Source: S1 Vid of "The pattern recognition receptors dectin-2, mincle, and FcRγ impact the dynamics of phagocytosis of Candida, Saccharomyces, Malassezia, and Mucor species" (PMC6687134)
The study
The authors mix mouse bone marrow-derived macrophages (BMDM), wild-type or lacking dectin-2, mincle or the adaptor FcRγ, with one of six fungi, and use live spinning disk confocal microscopy to follow how the macrophages interact with the fungal cells.

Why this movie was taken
It is the sample movie for the live imaging assay, with BMDM and Candida albicans strain CAI4-CIp10; the BMDM genotype is not stated. In the assay, three fungal cells were added per macrophage, at 37°C, with LysoTracker Red (stains acidified compartments) and YOYO-3 (enters only cells with lost membrane integrity and marks nucleic acids). Red here is probably LysoTracker Red, but no label says so. The fungus is not described as fluorescently labelled. Single panel. Assays ran for 6 h; the frame interval and the period covered by this movie are not given, and no clock is printed. The white scale bar has no stated length. Whether frames are single planes or projections is not stated.

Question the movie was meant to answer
What do the macrophages and the fungal cells do when together, and where and when does red signal appear or change?

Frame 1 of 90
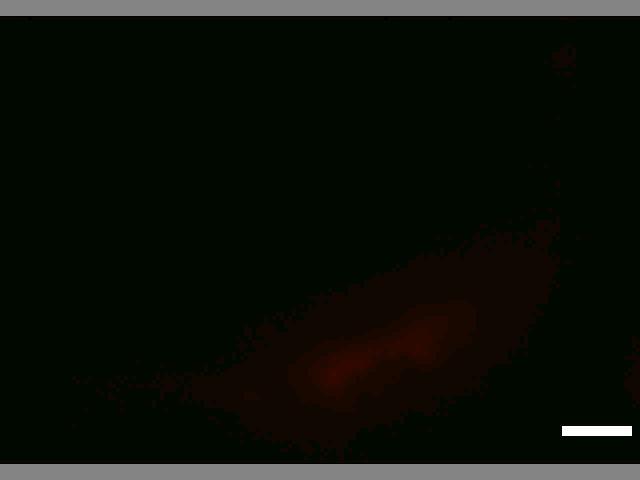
A bone marrow-derived macrophage is at rest here, with most of its acidified compartments pooled in the middle of an elongated body. The signal, probably LysoTracker Red, is strongest in two joined patches along the cell's long axis and fades to a faint haze out to its edges. That fits late endosomes and lysosomes gathered near the nucleus, where macrophages usually hold them on microtubules, though single vesicles are not resolved. A tapering process on one side and a drawn-out opposite corner suggest a spread, adherent cell. Faint signal elsewhere may come from neighbouring cells.

Macrophages recognise Candida albicans wall sugars through receptors such as dectin-1 and dectin-2, the latter signalling through FcRγ. They then wrap the fungus in actin-driven membrane and seal it in a phagosome, which normally acidifies by proton pumping and lysosome fusion. Candida can resist by growing hyphae that stretch or rupture the phagosome and can kill the host cell. The assay probes this contest, with YOYO-3 reporting cells that lose membrane integrity.

No fungal cell can be identified yet; being unlabelled, Candida could be present but unseen. Nothing resembles an acidified ring around cargo, so this frame gives no evidence of uptake.

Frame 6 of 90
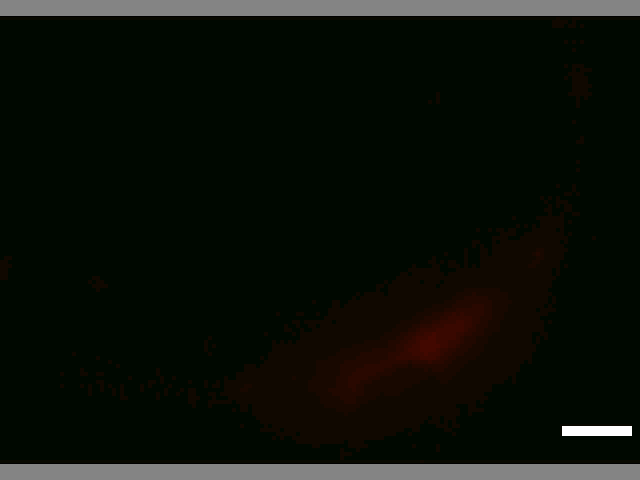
The macrophage is moving its acidified compartments within an elongated central pool. The two patches first draw into a more continuous band, then signal concentrates in the half nearer the drawn-out corner, while the opposite half becomes comparatively weaker. Motor-driven transport of lysosomes along microtubules probably explains this, though focus shifts could contribute. The pool also brightens over several frames, which could mean continuing dye loading, tighter clustering or more acid; these cannot be separated here.

The cell margin draws in slightly at the base of the tapering process, while the opposite corner narrows toward a faint strand. This suggests modest reshaping, so "at rest" was too strong in my first note.

Small bright bodies appear beside or over the macrophage's edge and near its process, each for only one frame. They may be drifting yeast with dye-stained vacuoles, or debris. None stays attached or is seen entering, so uptake is still not shown.

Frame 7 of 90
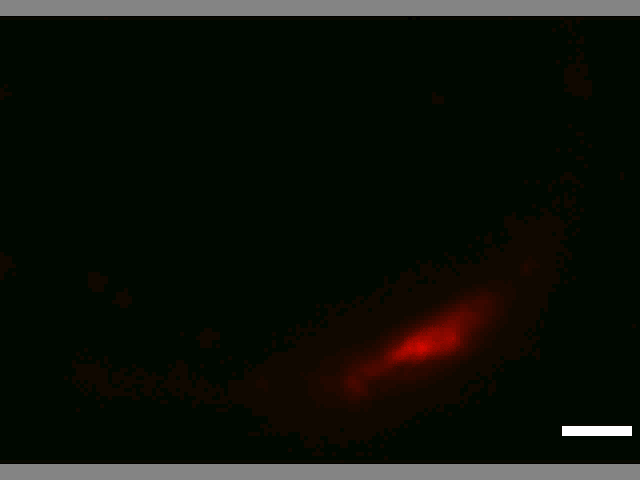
The macrophage's acidified compartments now give a much stronger and tighter signal within the same central pool. The half nearer the drawn-out corner becomes a compact, bright mass, joined by a narrow strand to a small separate focus toward the tapering process. The faint cell body keeps roughly its extent and brightness, which argues against a simple rise in exposure. Lysosomes probably packed more closely or acidified further, but because the pool also sharpens in a single frame, its moving into focus is at least as likely.

A dim spot near the drawn-out corner persists with only a slight inward shift, consistent with a peripheral endosome or lysosome.

Several faint spots outside the cell and near its process also stay in place, so unlike the transient bodies noted earlier, these are probably settled yeast, debris or fixed background. The brightening mass is solid, with no rim around cargo, so it does not show a phagosome acidifying around Candida.

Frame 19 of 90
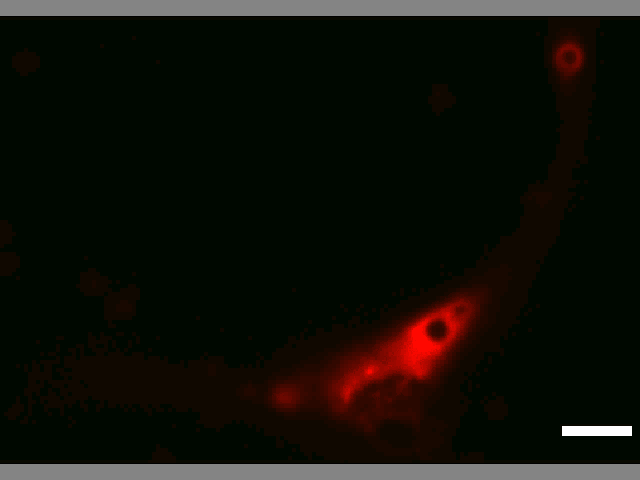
The macrophage has probably begun taking up Candida. A dark, round lumen with a sharpening bright rim emerges in the lysosome pool, with a smaller one beside it, and a similar ring enters along the long process and travels toward the cell body. Unlabelled yeast excluding dye from an acidified phagosome would look like this; fluid-filled macropinosomes or vacuoles could too, and the central lumen may have come into focus rather than just formed.

Pale bodies of yeast size also settle around the cell and stay in place, so they are probably Candida. One beside the shorter process is overtaken as that process widens, leaving only a bump on its margin. Another meets the cell's flank, where the last frame shows a dark, weakly rimmed lumen under newly spread cytoplasm. Binding followed by wrapping is likely, although closure of a cup is not resolved. One of a touching pair that remains outside bulges on one side, perhaps starting a bud or germ tube.

The inward-moving ring, and a bright body approaching along the shorter process, fit dynein-driven transport toward the lysosome-rich centre. The pool brightens strongly at the end, through acidification, clustering or better focus.

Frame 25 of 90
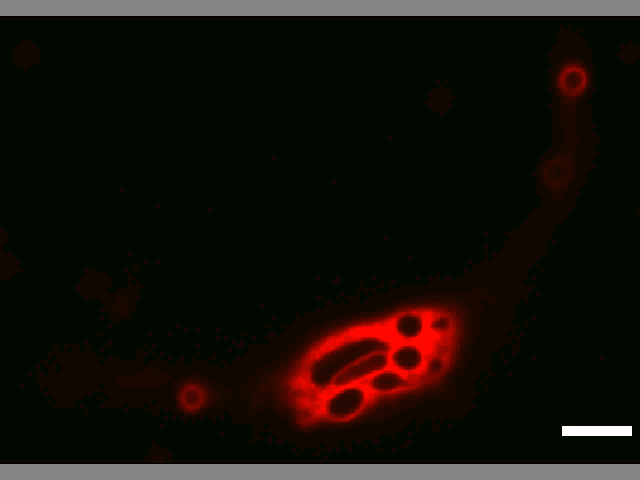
The macrophage is engulfing yeast along its flank and acidifying the compartments that hold them. One pale, yeast-sized body stays still while the cell margin spreads around it, shows a faint rim inside that cytoplasm, and is no longer outside one frame later. Nearby lumens that first have weak rims gain thick acid rims within about three frames, while the spread margin draws back into a compact oval packed with at least six lumens. Lysosome delivery to new phagosomes fits this sequence, although better focus may contribute. The large elongated profile could still be the nucleus, and the slender one beside it a germ tube, a spacious vacuole or part of the nucleus.

In the shorter process, a dim ring appears beneath the place where a yeast had been overtaken, then brightens almost threefold in one frame, probably the same yeast in an acidifying phagosome. In the long process, a faint body bulging the margin becomes a second, dim ring. The first ring there drifts outward and then inward, so transport is intermittent or bidirectional.

Beyond the shorter process, the lower of the paired yeasts sends out a tapering projection. It is probably germinating, so part of the fungus is switching to filamentous growth outside the cell.

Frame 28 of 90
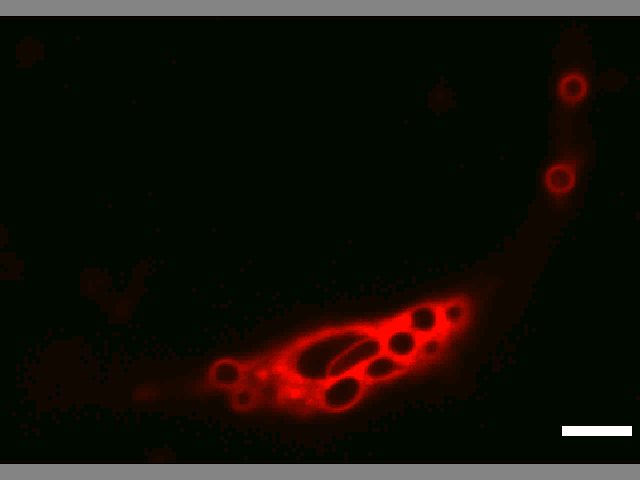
The macrophage is gathering outlying, probably yeast-containing phagosomes into its lysosome-rich body. In the shorter process, the ring first hardly moves, then a larger ring appears beside it, and within two frames both lie at the body's edge. The smaller seems to overtake the larger, though identities are uncertain. This start-and-go movement fits dynein-driven transport. The body also stretches toward them, so cell reshaping probably closes part of the gap. Separate bright foci now lie between rings and body, probably lysosomes positioned to fuse, but no fusion is resolved.

In the long process, the dimmer ring brightens more than twofold in one frame while staying nearly in place. Rapid acidification is possible, but its sharper outline suggests it also moved into focus. The outer ring only creeps inward.

The packed lumens rearrange as the cell lengthens and narrows, yet keep continuous rims, and the slender profile inside does not lengthen. Outside, the projection from the paired yeasts does lengthen into a clear germ tube, about as long as a yeast is wide. The fungus beyond the macrophage's reach is therefore filamenting while the enclosed one shows no visible growth.

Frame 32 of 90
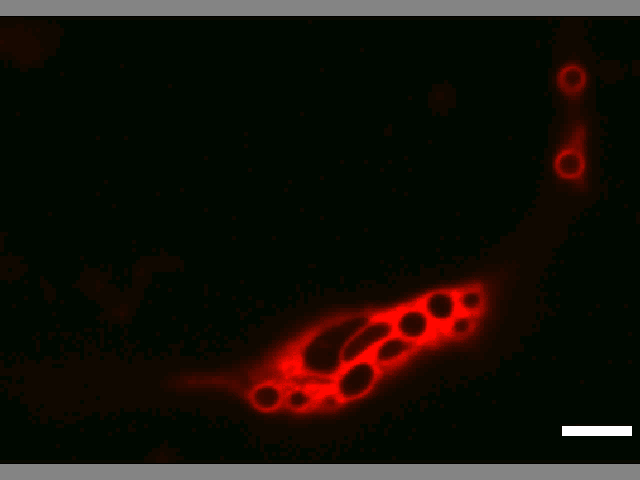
The macrophage brings the two probable phagosomes from its shorter process into its main body, with the smaller still ahead. Both close in on the packed lumens until the final step, when the whole group shifts toward the long process and carries them along. Motor-driven transport, probably dynein, could explain the first phase, and cell contraction or migration the second; the thin strand left in the shorter process fits a narrowing rear.

The separate lysosomal foci give way to more continuous acid signal around these arrivals, and their rims strengthen. Lysosome docking or fusion is likely, but crowding and better focus could look the same.

The long-process rings only move back and forth, ending slightly farther out, so directed inward delivery is not supported there. A faint acidified tail lengthens outward from the inner ring, perhaps a membrane tubule or trailing lysosomes.

Inside the cell the slender profile does not lengthen and the rims stay continuous. Outside, the Candida germ tube bends and extends toward the macrophage as a hypha, and a separate short filament appears beside it. Hyphal growth is therefore under way outside the macrophage, with no sign of phagosome rupture within it.

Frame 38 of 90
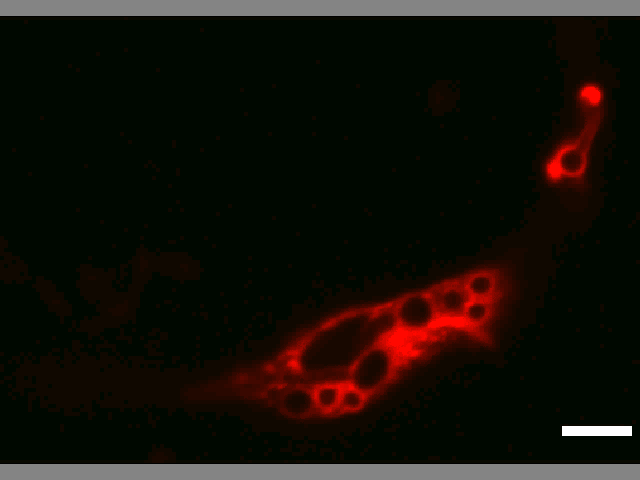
The macrophage's outer long-process compartment abruptly changes state: after creeping inward, it switches within one frame from a dark-lumened ring to a smaller, solid, bright body, and stays that way. LysoTracker entering a dying yeast could do this, but the shrinkage fits a fluid-filled vacuole collapsing at least as well. A different focal level remains possible.

From that same frame, the inner ring gains a bright cap on its body-facing side that grows into a bulb, probably lysosomes docking; its lumen stays dark, so content mixing is not shown. Its tail now nearly bridges to the outer body, fitting a membrane tubule between compartments.

In the cell body, the slender profile fades gradually, then several rims dim while two small rear ones sharpen, which suggests tilt or focus more than rupture. Grainy acid signal gathers along one flank, where the margin extends a point, so lysosomes may be redistributing as the cell reshapes.

Outside, the Candida hypha keeps advancing toward the macrophage, and a second filament elongates toward the shorter process. Their steady extension shows living fungus next to the cell that has not been taken up.

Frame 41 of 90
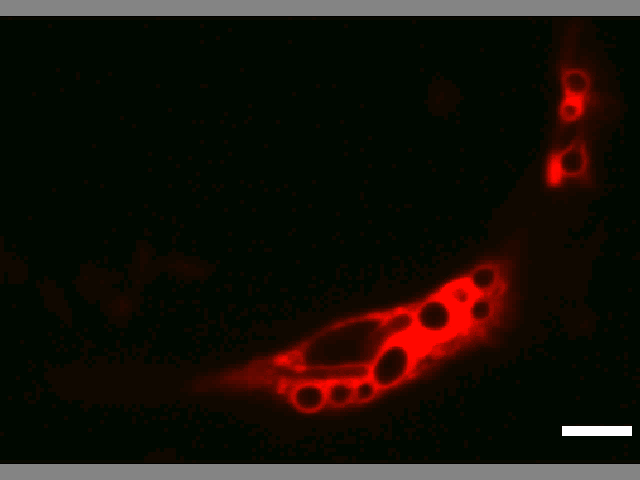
The macrophage is concentrating its acidified compartments among the phagosome-like lumens nearest the long process. Grainy signal along the flank becomes a dense, continuous mass, wraps one small lumen first, then fills the space between its neighbours, as the pointed margin withdraws. Lysosomes are probably clustering and docking there, perhaps fusing. The wrapped lumen looks smaller and less dark by the end, which could reflect shrinkage or dye entry, but also a different focal level; its neighbours stay dark with intact rims.

In the long process, all compartments nearly vanish for one frame, then return as an outer ring, a small bright-rimmed ring and the familiar capped ring. So sudden a loss and recovery points to focus, and makes my earlier idea of a vacuole collapsing into a solid body doubtful. The cap persists and elongates, consistent with attached lysosomes.

The faded slender profile also returns without lengthening, again arguing against rupture. The narrow, straight profile below the possible nucleus, faint since before the last pause, is now sharper; whether it is hypha, tubule or cytoplasm is unclear. Outside, the Candida hyphae extend slightly farther, still without contact with acidified compartments.

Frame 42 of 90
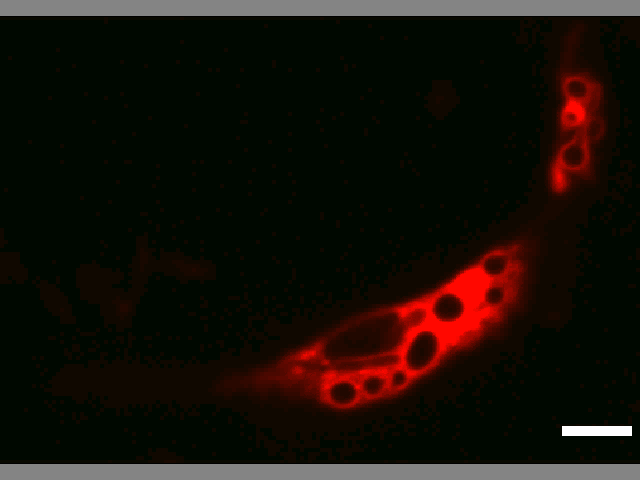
The macrophage pulls its rear forward toward the long process, carrying its probable phagosomes with it. The three rear lumens and the large oval one move about twice as far as those at the leading end, so the packed group shortens as well as advancing. This fits actomyosin contraction of the trailing side, with the rear strand drawn in behind. The process compartments shift only slightly, so here the gap narrows mainly because the body advances, not because cargo is transported inward.

The small wrapped lumen disappears into the dense acid signal while its neighbours stay dark and rimmed. Dye entry or collapse after lysosome fusion is possible, but lysosomes covering it or a focal change would look the same.

The straight profile travels with the body without lengthening, so it still offers no evidence of hyphal growth. In the process, the cap stretches toward the body, probably as lysosomes spread along it, and a faint new ring appears alongside, perhaps simply entering focus.

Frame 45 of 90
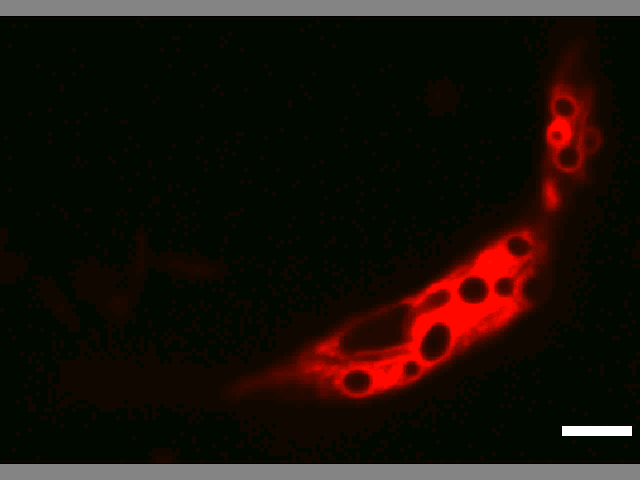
The macrophage now extends its leading side: lumens along its upper flank advance about twice as far as the rear ones, reversing the earlier rear-led shortening. This alternation fits crawling by protrusion and contraction.

The middle of the three rear lumens stays dark, then is replaced by dense acid signal in one frame while both neighbours remain sharp. That local change argues against a whole-cell focus shift. LysoTracker entering a dying yeast is a strong candidate: in other Candida-fed macrophages, dye entry into the fungus coincides with growth arrest and loss of fungal GFP (PMC11482207). A vacuole fusing with lysosomes, or lysosomes sliding over it, remain possible.

A dark notch appears at the leading margin, with acid signal only on its inner side. It could be a yeast being engulfed or a compartment entering focus; one frame cannot decide.

In the long process, the outer rings close up on the nearly stationary inner ring. Its cap separates as a discrete elongated body and moves toward the cell body, so my idea of docked lysosomes fits at most a temporary contact.

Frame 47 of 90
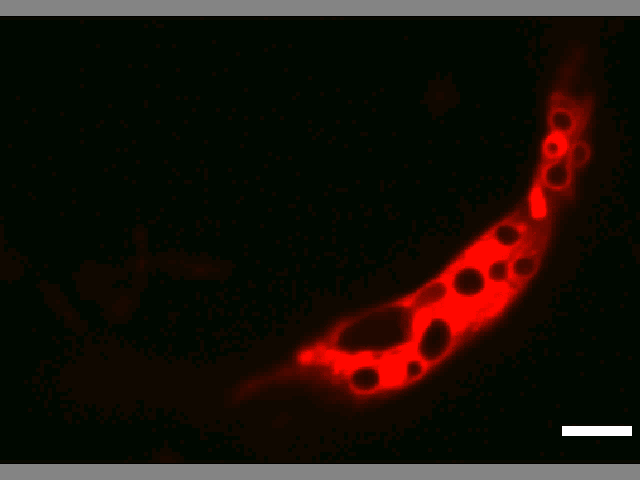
The macrophage is pulling its two phagosome-rich regions together. The process compartments shift toward the body almost as a group, keeping their order, while the leading lumens shift toward them and the bend between the two straightens. Cell contraction under tension explains this shared movement better than separate motor-driven transport of each ring. The discrete acidified body still leads the group and brightens near the cell body.

The notch at the leading margin gains a dim outer rim, then a clear, complete one, and moves with the neighbouring lumen. Phagosome closure followed by lysosome delivery would look like this, but no yeast was seen binding, so an existing compartment entering focus remains at least as likely.

At the rear, acid signal thickens under the possible nucleus and replaces the straight profile in one frame. A rigid hypha should not vanish so easily, so that profile was more likely a lysosome-poor gap or tubule. The lost middle lumen stays filled, making a momentary focus lapse less likely. Other rims remain intact.

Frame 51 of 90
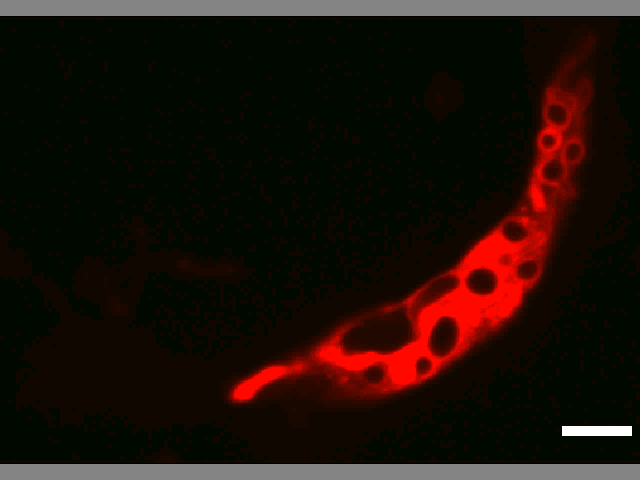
The macrophage loses another small lumen from its packed leading group, this time gradually. The lumen beside the persistent former notch shrinks and fills with acid signal over about four frames while its neighbours stay dark and rimmed. A local process, such as vacuole shrinkage, lysosome fusion or dye entering a yeast, fits better than whole-cell defocus, though the lumen could be sinking below the plane.

In the final frame, the trailing process suddenly holds a bright, curved, continuous acidified structure reaching back toward the body. It may be a tubular lysosome or lysosomes packed into the narrow strand. It was not seen extending, and the rear lumen blurs as the slender profile sharpens, so tilt or refocusing probably contributes. It is filled rather than rimmed, giving no clear sign of a hypha.

The body edges toward the long process, whose rings hardly advance. The discrete acidified body there stalls and narrows, so its continued inward transport is unsupported.

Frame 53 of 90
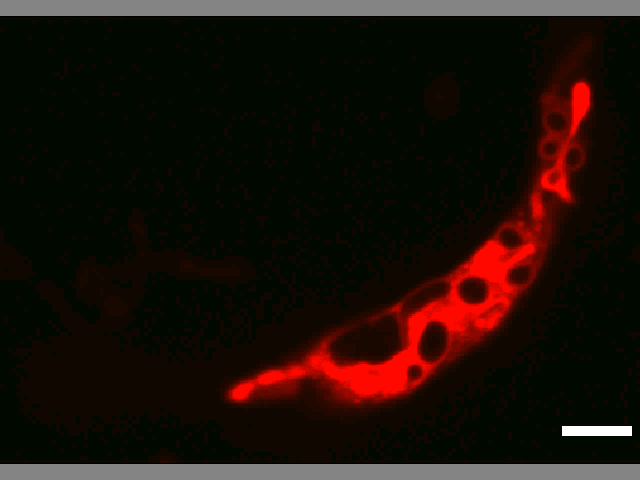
The macrophage is stretching and rearranging its acidified compartments at both ends of the cell. In the long process, the rings first dim; in the next frame a bright club with a thin neck threads between them to the inner ring, whose lumen now looks smaller inside a thickened, angular rim. This could be a tubular lysosome contacting or fusing with that compartment, or a tubule drawn from it. Its growth was not seen, so entry into focus is possible, and its tapered neck does not suggest a hypha.

In the trailing process, the filled structure separates from the body, then reappears as a chain of beads spanning the gap. That fits a deformable tubule or lysosomes lined up along microtubules, rather than rigid fungus.

The rearmost lumen sharpens, then gives way to dense acid signal in one frame while its neighbour persists; filling, covering by lysosomes and local focus change remain open. The body slips rearward, mostly in the last step, so its forward advance was not sustained.

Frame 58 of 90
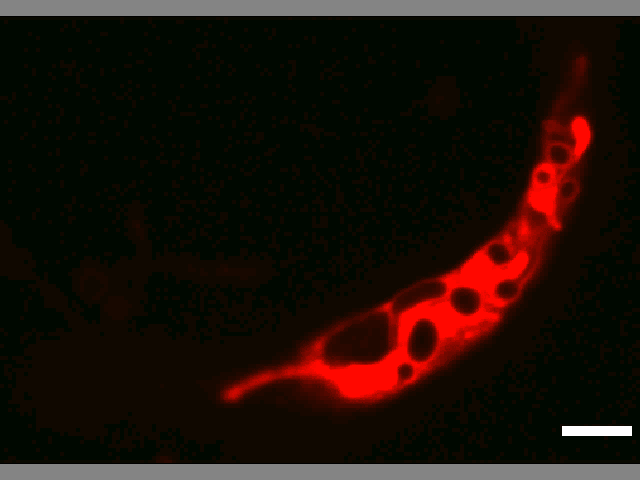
The macrophage is drawing its long process toward the body while acid signal redistributes locally among the compartments inside it. In one frame the club's thin neck is lost, the small ring beside it gains a thick, bright rim, and the inner ring's lumen fills. A gap still separates these two, then closes, leaving one mass around a single small lumen. Two nearby rings stay thin-rimmed and dark, so a local event is plausible: lysosome fusion, perhaps fed by the tubule, or LysoTracker entering a damaged yeast. Overlap or a local focus change remains possible.

All the process compartments move bodyward in order: quickly, then almost pausing, then quickly again. They travel farther than the leading lumens, which slip rearward, so the cell shortens. Retraction under actomyosin tension fits this better than separate transport of each ring.

The rear beads merge into a smooth, thin, curved strand, again tubule-like. The packed lumens and slender profile persist without lengthening or rupture. Outside, the paired yeasts now show distinct round outlines, and the hypha extends toward the macrophage with a side arm growing away from it. The cell's pale trailing margin spreads close to both, probably bringing macrophage membrane near the fungus.

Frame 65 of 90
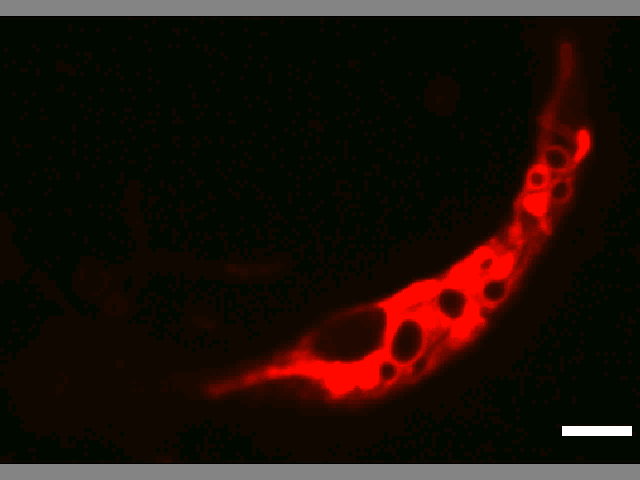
The macrophage fills or replaces two long-lived lumens, one after the other, while most of its compartments keep dark interiors and intact rims. First, the former notch at the leading end gives way in one frame to grainy acid signal, then to a much smaller, thick-rimmed lumen. Lysosome fusion with shrinkage could do this, as could a smaller compartment replacing it in focus.

Next, the slender profile stays dark until dense acid signal abruptly takes its place and remains, while the possible nucleus and nearby oval lumens are preserved. The filled body keeps a smooth, elongated outline only somewhat thinner than the lumen. LysoTracker entering an elongated, damaged fungal cell fits at least as well as lysosomes filling a vacuole, so my germ-tube idea stays open.

In the process, a narrow gap reopens between the small ring and the solid body, so their apparent merger was probably contact or overlap. The body slips gradually rearward as its trailing strand extends.

Outside, the hypha's tip nears the macrophage's flank, while the pale trailing margin spreads toward the paired yeasts. The cell and the filamenting fungus are closing on each other from two sides.

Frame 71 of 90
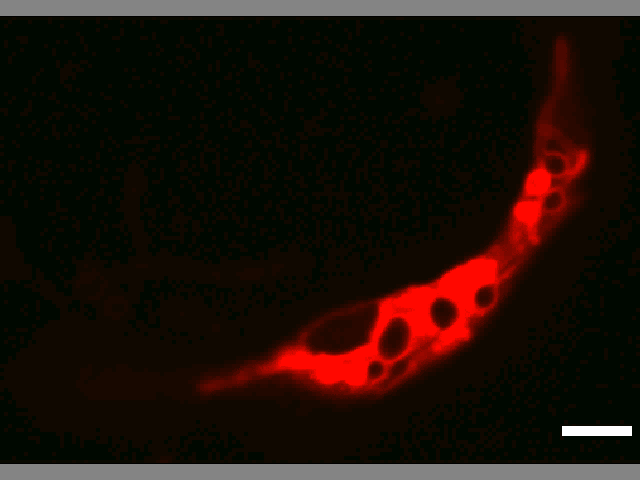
The macrophage converts two more small, thick-rimmed compartments into solid acidified bodies, while larger lumens stay dark. At the leading end, the small lumen that replaced the former notch fills within one frame and stays filled. In the long process, the small ring's lumen narrows and pales, then disappears two frames later, while its two thin-rimmed neighbours remain open. The ring's outer diameter hardly changes as it fills, which argues against a shrinking vacuole. LysoTracker entering a dying yeast of fixed size, or lysosomal content filling a phagosome, fits better; signal saturation could hide a remaining tiny lumen.

This newly solid body briefly blends with the adjacent one, then a dark boundary returns, again favouring contact over fusion. Lumens in body and process drift rearward together by similar amounts, and the trailing strand lengthens slightly, suggesting whole-cell movement rather than separate cargo transport. Fine paired lines also run from the cell body into the long process, either tubules or the membrane around a slender filament.

The surviving lumens neither elongate nor lose their rims. Outside, the hypha remains attached to its round mother yeast and points at the macrophage's flank, so growth has gone on there while enclosed cells look arrested.

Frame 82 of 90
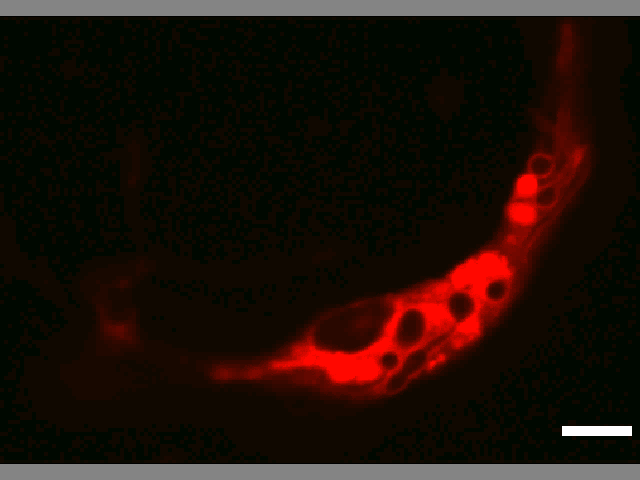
The macrophage starts to take hold of the filamenting Candida outside it. Beyond the trailing process, two round yeast outlines sit unlabelled until acid signal gathers on the lower one, from which the hypha grew. Within two frames this becomes a bright cup around that yeast, and in the last frame a branch of the trailing process joins it. Phagocytic-cup formation with lysosomes drawn close fits this; endolysosomes contact nascent phagosomes early in bead-fed macrophages (PMC7360967). The yeast's fixed position before the cup forms argues against a compartment simply entering focus.

Two dark lumens along the cell's outer flank seem to join into one elongated, thinly rimmed compartment as their pale boundary disappears. Fused vacuoles or phagosomes could explain this, as could a budding or germinating Candida turning into focus.

Fine paired lines along the long process become clearer and now outline a parallel-sided tube. That shape fits membrane around an enclosed hypha better than before, though a lysosomal tubule remains possible. The two solid bodies there touch, then separate, so again they did not fuse. The packed lumens hardly progress, then advance toward the process in the last step. Most rims persist, giving no clear sign of rupture.

